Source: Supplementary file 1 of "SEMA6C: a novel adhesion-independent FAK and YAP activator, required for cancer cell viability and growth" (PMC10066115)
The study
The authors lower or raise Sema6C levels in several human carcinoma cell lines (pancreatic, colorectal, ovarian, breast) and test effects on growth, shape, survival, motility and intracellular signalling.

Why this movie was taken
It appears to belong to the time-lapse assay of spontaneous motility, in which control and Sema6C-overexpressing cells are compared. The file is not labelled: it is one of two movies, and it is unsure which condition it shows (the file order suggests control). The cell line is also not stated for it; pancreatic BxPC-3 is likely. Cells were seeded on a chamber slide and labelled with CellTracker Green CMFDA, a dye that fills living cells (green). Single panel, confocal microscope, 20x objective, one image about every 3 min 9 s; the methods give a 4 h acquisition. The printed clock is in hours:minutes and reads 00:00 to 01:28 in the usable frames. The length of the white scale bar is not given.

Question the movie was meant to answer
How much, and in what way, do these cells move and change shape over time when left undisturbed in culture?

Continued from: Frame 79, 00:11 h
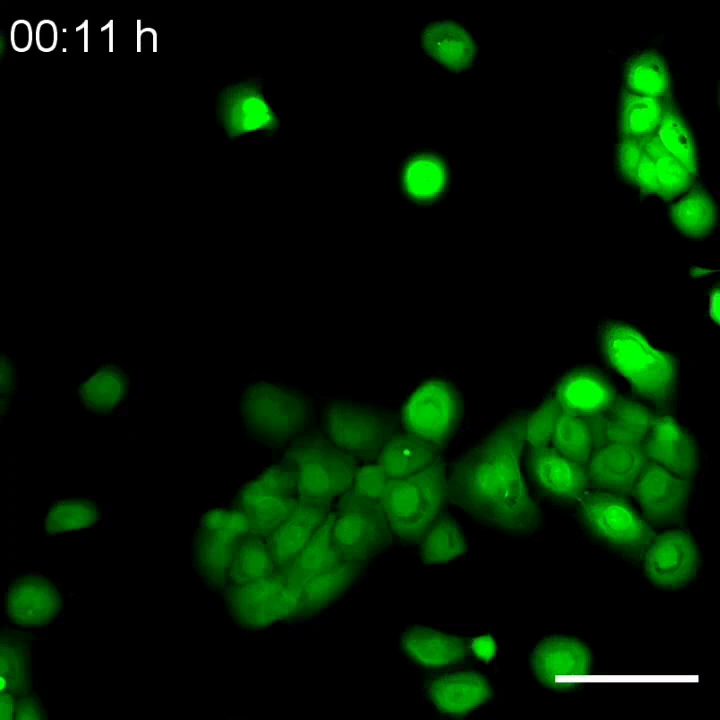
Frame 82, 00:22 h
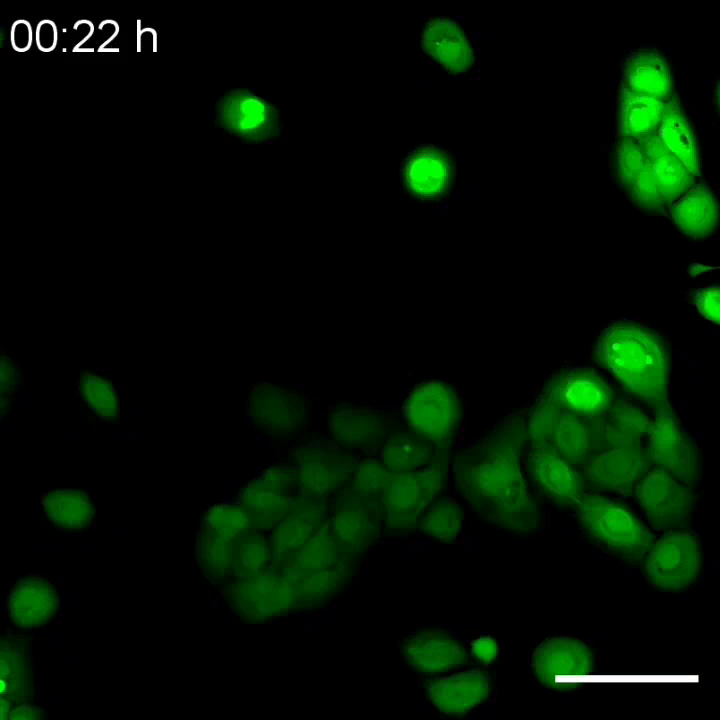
The upper-left cell loses its front almost as soon as it formed one. By 00:22 its bright body has stopped advancing and pale cytoplasm lies on both sides of it, so its crawl was a brief step, probably ended when Rac activity spread around the rim. This third pass adds no independent evidence.

The round neighbour stays spherical with no visible division plane, leaving mitosis unsupported. The tapered cell withdraws from the small bright one without a lasting contact. By contrast, the edge cell of the right island appears to stretch upward as the large cell's tail comes down, so both partners probably build that contact.

The upper-right cluster's lower cells spread toward the cell beneath, replacing a ragged fringe with a smooth border, so spreading precedes its compaction. The left island's lower-right margin draws back, but stronger dimming there than in the cluster suggests uneven focus, which could hide thin edges.

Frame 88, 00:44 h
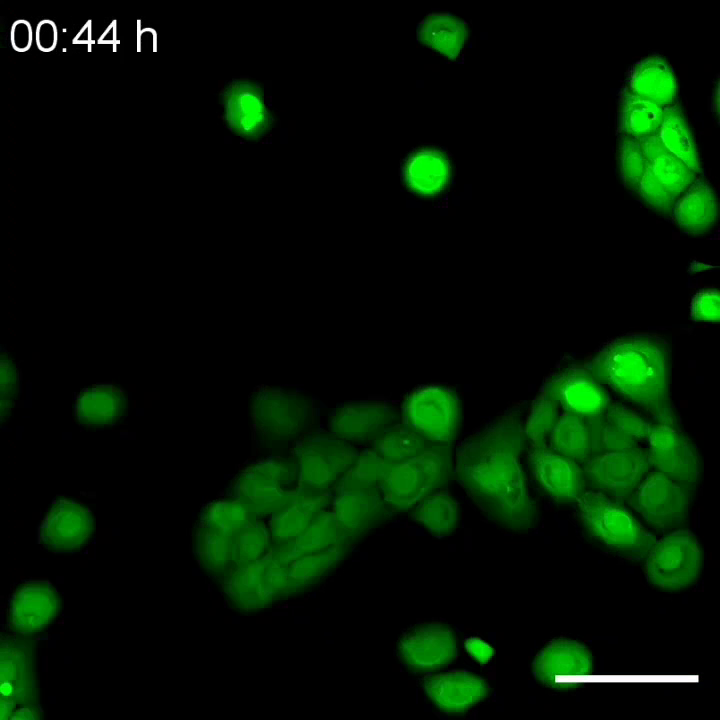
The large cell is drawn toward the right island after making contact. By 00:33 the bright body at the edge cell's tip, stretched upward at 00:22, has shortened to a compact bulge at the junction, and by 00:44 the large cell has settled lower and broadened. Actomyosin pulling across a cadherin contact could link these changes. However, this bright body was already at the edge cell's tip before the contact formed, so the bulge is not a product of the contact and may be a small separate cell overlapping there. This third pass adds no independent evidence.

The left island does not tighten uniformly: a notch opens on its upper-left side by 00:44 while its lower margin straightens. Tension may strain one contact as it shortens the group, although sharper focus could reveal an existing gap.

The left spindle cell becomes compact by 00:33, then widens along a new axis, so rounding can reset polarity. The cell beneath it shifts downward by about a third of its length with its upper end tapered, probably a brief step with a trailing tail. The bright spherical cell still does not divide.

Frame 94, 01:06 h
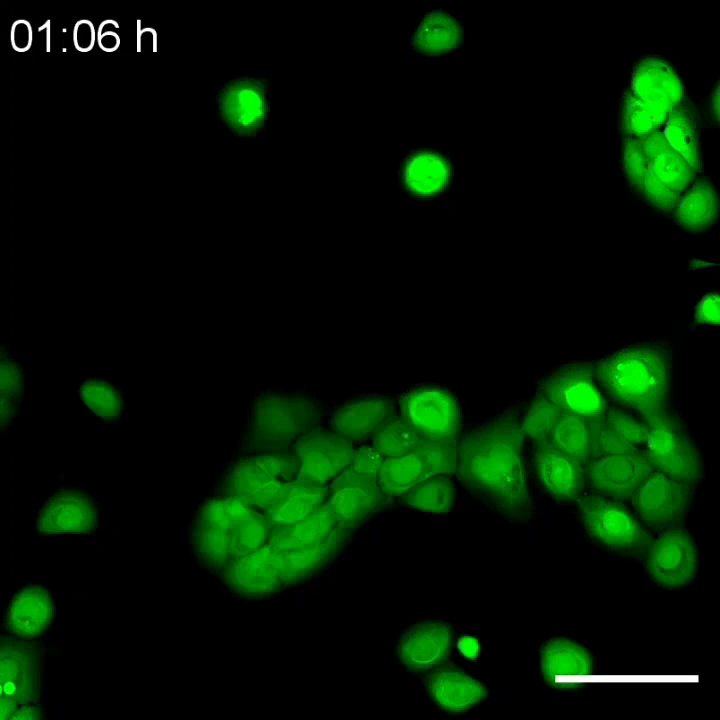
Contacts at the island margins mature while those between solitary cells stay provisional. This third pass adds no independent evidence. On the right island, the large cell meets the edge cell along a broader border. The bright bulge at their junction does not spread into the edge cell: it rounds into a sharply bounded body about half a cell wide, which favours a small separate cell overlapping or wedged there. Beside it, the bright top cell fills out a smooth pale sheet where its ruffle withdrew.

Below the left island, two solitary cells broaden a contact begun by 00:44, as they taper toward each other at one end. Rac-driven extension probably made this contact, but touching alone does not show adhesion.

In the left island, a second cleft opens near the lower margin by 00:55, then narrows by 01:06. Tension may strain contacts before neighbours reseal them, though focus changes too. In the upper-right cluster, by contrast, a border is lost from view: the top cell's rounded bright body spreads across the cell below. The left spindle cell slims and tilts, again losing its axis.

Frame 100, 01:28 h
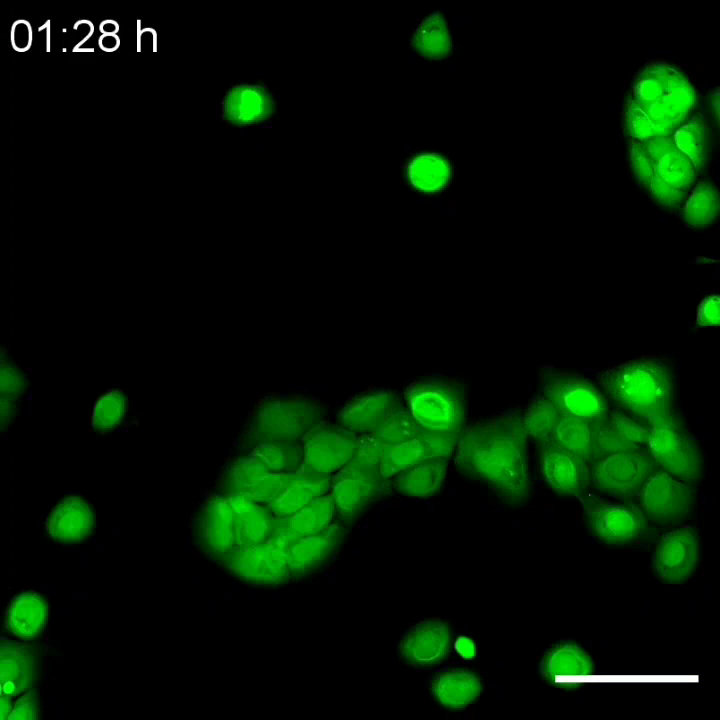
The margins show that a protrusion can lose its position between one image and the next, 11 minutes later. This third pass adds no independent evidence. The bright top cell of the right island trades its smooth sheet for a thin process by 01:17, which broadens into an angular corner by 01:28. Shifting Rac activity could explain the switch, though the straightest edges may be video blocking.

The upper-left solitary cell withdraws its lower tail and now has pale cytoplasm mainly on its right, opposite its earlier front. Its step therefore set no lasting direction. The spindle cell keeps its axis until 01:17, then is turned by nearly a right angle at 01:28.

Contacts inside groups persist better. The cell at the left island's lower edge flattens along the margin by 01:17 and thickens again without detaching, as cadherin anchoring would allow. In the upper-right cluster the lower cells keep their neighbours, but the two top cells are reorganised: their merged bright mass resolves by 01:28 into rounded bodies under one smooth outline. Cells sliding over or into each other would explain this, as would division or fragmentation.

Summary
These carcinoma cells, probably BxPC-3, keep their islands together while continually remodelling their edges. The likely machinery is Rac-driven actin protrusion, myosin contraction, and integrin and cadherin adhesion, none of it imaged directly. From 00:00 to 00:22, a tapered cell touching the left island from below retracts its point, and the large cell above the right island reaches an edge cell. The tapered cell stretches and rounds again by 00:44, then flattens against the island, roughly doubling their shared border by 01:17; the large cell settles and broadens its contact. Between 00:00 and 01:28 the left island's lower end draws in steadily by nearly a cell length (about half of this after 00:44), while the right island shifts much less, consistent with shared tension. In the upper-right cluster, the top cell rounds up, merges in outline with the cell below by 00:55–01:17, and at 01:28 several rounded bright bodies lie under one smooth outline. Solitary cells reshape and reorient, with brief steps that set no lasting direction. The file holds twelve distinct images, 11 minutes apart by the clock, and replays them, so the repeats are not new evidence. The triangular cell's disappearance at 02:01 lies beyond the usable frames, among borders cut unnaturally straight, so I draw no conclusion from it.

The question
This movie answers the question partly. The cells change shape strongly but travel little: solitary cells typically shift by about a tenth of a cell length between images, and from 00:00 to 01:28 most end about half a cell length or less from where they began, without a shared direction. Grouped cells can go farther. A cell toward the left island's right end moves about one cell length, the tapered cell rather more as it is carried along, and the large cell over half a length toward the right island (00:00, 01:28). Speeds cannot be given without the scale, and the usable record covers only 88 minutes. Focus changes blur thin edges. In the paired file, cells are smaller, more scattered and at first more elongated (median length-to-width about 1.7 against 1.3), and they step about twice as far relative to their length. Both files dim at 00:22 and their cells later look smaller, so those changes probably come from shared imaging or culture conditions. As neither file is labelled, the difference cannot be assigned to Sema6C.

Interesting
The left island shortens unevenly: its lower end and right-end cells draw upward while its upper border barely moves. Stronger contraction or weaker substrate grip below could explain this. I am fairly sure of the inward movement, not its cause. Laser-cutting the margin, traction-force imaging and mild myosin inhibition would test it.

Two cells at the top of the upper-right cluster become several bright, rounded bodies within one smooth outline between 00:44 and 01:28. One cell sliding over or entering another, division, fusion or early apoptotic fragmentation would fit. I am sure of the rearrangement, not its nature, because the signal is saturated. A nuclear dye, a membrane marker and a caspase reporter would decide. Neighbouring cells also contain dark, dye-excluding spots, one clear through 00:55 and another mainly at 00:44–00:55, which are probably vacuoles.

A narrow bridge links two cells at the right island's lower-left margin from 00:00 to 01:28, with a bright speck beside or on it that fades and returns. It could be a late cytokinetic bridge with a midbody, or an adhesive tether. The bridge is clear, its identity very uncertain. Staining tubulin, a midbody marker and E-cadherin would distinguish them.

